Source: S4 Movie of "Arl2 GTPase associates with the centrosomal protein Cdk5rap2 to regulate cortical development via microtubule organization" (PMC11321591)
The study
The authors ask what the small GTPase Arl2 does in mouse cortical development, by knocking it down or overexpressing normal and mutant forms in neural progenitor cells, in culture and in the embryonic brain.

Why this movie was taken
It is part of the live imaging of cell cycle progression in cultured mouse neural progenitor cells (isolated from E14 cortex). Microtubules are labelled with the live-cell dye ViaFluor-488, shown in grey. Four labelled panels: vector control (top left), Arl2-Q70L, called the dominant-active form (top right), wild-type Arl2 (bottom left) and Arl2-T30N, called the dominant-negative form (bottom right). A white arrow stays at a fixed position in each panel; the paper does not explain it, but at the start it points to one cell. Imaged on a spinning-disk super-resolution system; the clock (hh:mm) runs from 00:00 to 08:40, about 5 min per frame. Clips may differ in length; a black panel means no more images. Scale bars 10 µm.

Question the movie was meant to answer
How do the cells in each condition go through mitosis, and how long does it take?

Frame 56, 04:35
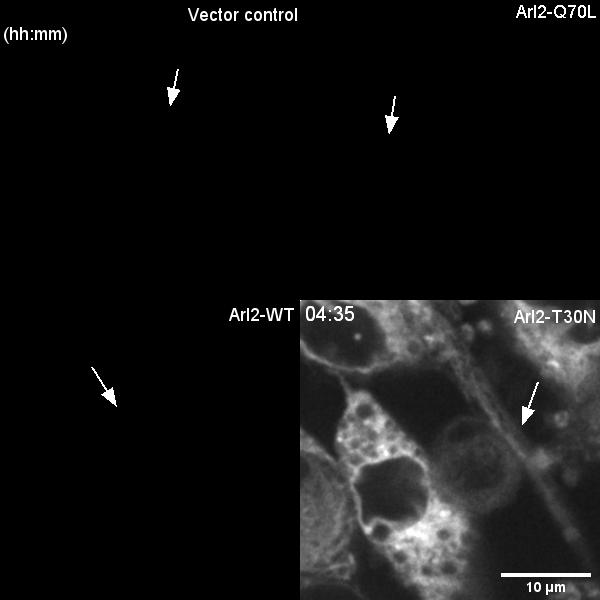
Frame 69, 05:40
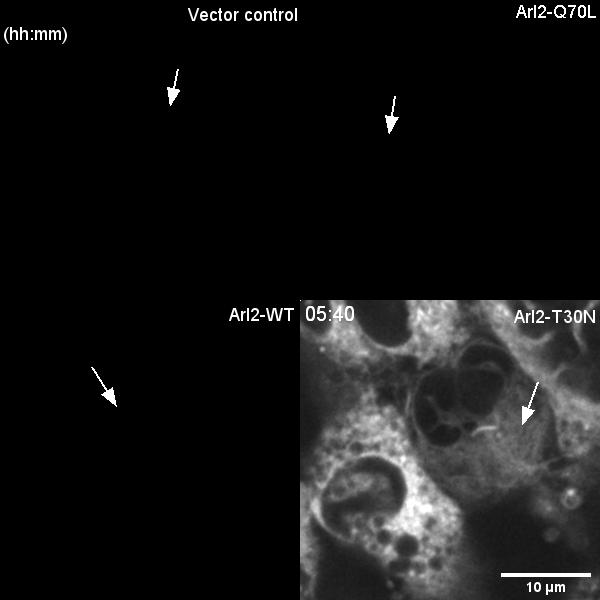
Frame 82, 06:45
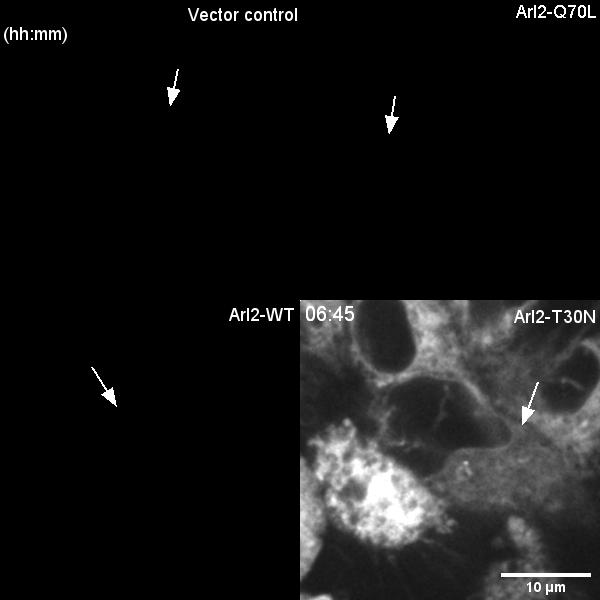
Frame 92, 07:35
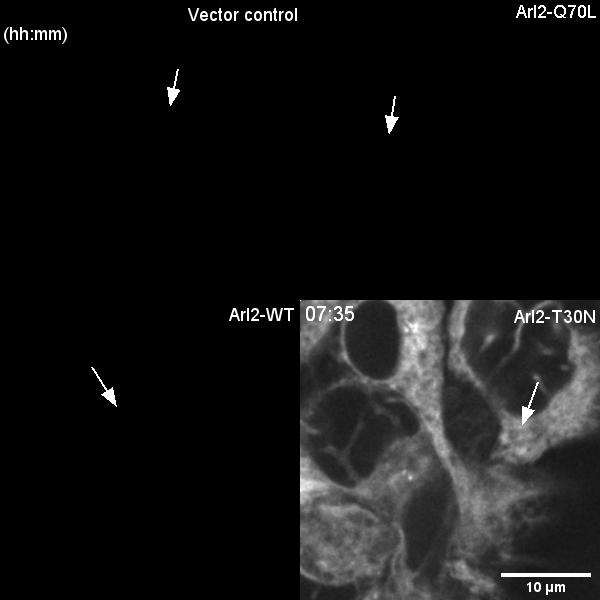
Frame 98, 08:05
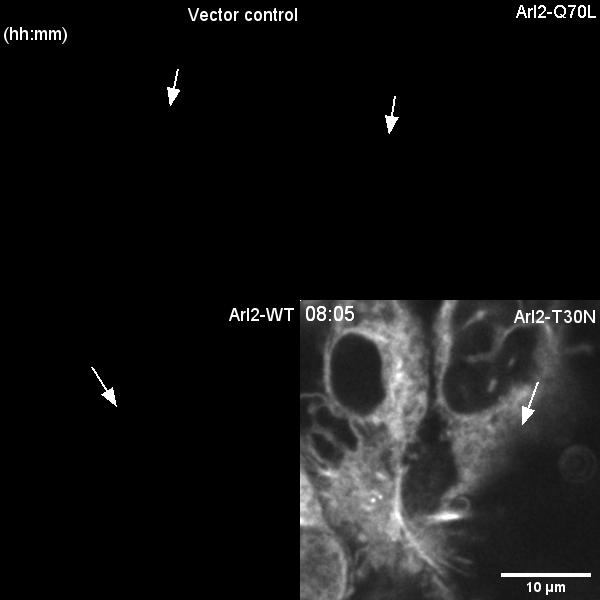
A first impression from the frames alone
Exit from the arrest without division into a cell with a many-chambered nucleus. The round faint cell at 04:55 is enlarged and mottled at 05:10, and flat with a lobed nucleus by 05:20-05:25, with no furrow, midbody or sister. The nuclear area stays divided by thin labelled septa with three-way junctions until 08:05. Fewer strands are visible at 06:45-06:55, but they are prominent again from 07:10. This fits mitotic slippage, with envelopes reforming around scattered chromosomes. That would make delay only part of the T30N outcome, the rest being polyploid or multinucleated progenitors. The septa may be cytoplasm between separate nuclei or deep folds of one nucleus; the movie cannot tell.

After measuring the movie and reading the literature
Arrested progenitor re-flattens undivided with a creased nucleus
In one filmed mouse brain progenitor carrying mutant Arl2, the cell stayed rounded for over four hours, then flattened with no visible division and rebuilt a nucleus crossed by dye-labelled creases, a stage the paper's figure labels "Telophase".

What cannot be tested comes first: the movie has one microtubule dye and one slice, so chromosomes, nuclear envelope and DNA content are unseen, and the control clips end about 30 min after division, too early to compare how long nuclear strands last. Everything below rests on one T30N cell.

That cell does what the first reader described. It starts flat, with a smooth nucleus. At 00:45 an aster forms; by 00:50-01:10 it is round with its nuclear outline lost. It stays round and dim until 05:00. The three other arrowed cells form bright spindles and divide. A bright-structure index is low in the arrested cell, but it overlaps one vector frame, so it supports rather than proves a missing spindle.

At 05:05-05:25 the same cell becomes mottled in place, spreads, regrows fibres and rebuilds one lobed nucleus. No furrow, sister or midbody was seen; a bright bundle at 05:40-05:50 lies within one cell. Strands are absent in 2 of 2 frames before mitosis and present in 9 of 9 after exit, in a larger nuclear outline.

Mitotic slippage is the best explanation, at about 80%, by inference. Several results limit the claim. Closed compartments are few and strands end freely, so deep folds fit better than many nuclei. A neighbour carries strands from the time its nucleus is first visible, with no filmed mitosis, and 3 of 8 control-panel nuclei have a short strand, though none has a branched network. Normal telophase nuclei are briefly patchy too. Two rounded shArl2 cells in S3 do not visibly divide, but keep a microtubule mesh and so do not replicate the event. Later the nucleus crumples and debris follows, so the cell may die.

The paper reports a 5.48 h T30N mitosis; no passage, response letter or figure opened names slippage. Fig 4C shows this very cell, and its 'Telophase' panel is the undivided, lobed-nucleus stage, a heading hard to reconcile with the movie.

The nearest opened paper, PMC13672370, already shows slippage followed by microtubule-lined nuclear folds in other cells. What is left as new is one likely example under Arl2-T30N and a different reading of one published panel. The test is H2B plus lamin B1 imaging, scoring divide, slip or die in every T30N cell.

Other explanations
1. Division out of plane, or late cytokinesis failure (about 10%). For: single slice; bright bundle at 69-71; telophase-like mottling at 62-63. Against: no furrow, bundle within one cell, larger nucleus afterwards.
2. Another interphase cell slides into the slice (about 5%). For: crowded, drifting field. Against: intermediate stages in place over consecutive frames.
3. Strands are ordinary folds unrelated to slippage (about 30%, for the strands only; compatible with slippage). For: upper-right neighbour, the vacuolated neighbour, 3 of 8 control-panel nuclei. Against: this cell had none before, and no control-panel nucleus has a branched network. The neighbour may have slipped before filming; unknown.
4. The cell was never in full mitosis, only rounded (about 5%). For: S3 shows cells that round for hours with an intact microtubule mesh; dark central disc from frame 24. Against: aster and then lost nuclear outline at frames 10-15.
5. Dying cell: unlikely for the exit itself, since it spreads and regrows fibres for over 2 h; death after 08:05 is possible.
6. Light or dye toxicity contributing to arrest: not excluded; other panels divide.

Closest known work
Nearest, opened: PMC13672370 (EMBO J 2026). Same: undivided exit by slippage, then microtubule-lined nuclear invaginations. Differs: RPE-1 and other cells, slippage forced by drugs or cyclin B1 loss, full markers. Left as new: one likely example in an Arl2-T30N mouse neural progenitor, and that the published 'Telophase' frame is this stage.
PMC11321591 (source, opened): delay and death, no exit mode.
PMC9340879 (opened): ARL2 depletion gives G2/M arrest with cyclin B accumulation in colon cancer cells; no slippage in passages read.
PMC2809749 (opened): loss of Arl2's partner TBCD gives spindle defects and abscission failure in HeLa.
PMC2913242 (abstract opening only): ARL2 RNAi in Trypanosoma blocks furrowing and cells accumulate defects of failed cytokinesis.
PMC2834648, PMC6274067 (abstract only): microtubule poisons cause arrest then slippage.
PMC8456695, PMC8102060 (abstract only): spindle defects in neural progenitors with delay and apoptosis (augmin), or cytokinesis failure and multinucleation (DIAPH3).

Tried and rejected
Two automatic nucleus segmentations leaked or failed; their numbers are not used. Hand outlines favour nuclei I could see clearly and still pick up rim. A midbody at frames 69-71 was rejected on zoom. Splicing at exit was rejected. S3 as a replicate was rejected after a second look, because both rounded cells keep an interphase-like mesh. Strands as a marker of slippage were weakened by the neighbour and control-panel check. Counting separate nuclei was not possible in one slice.

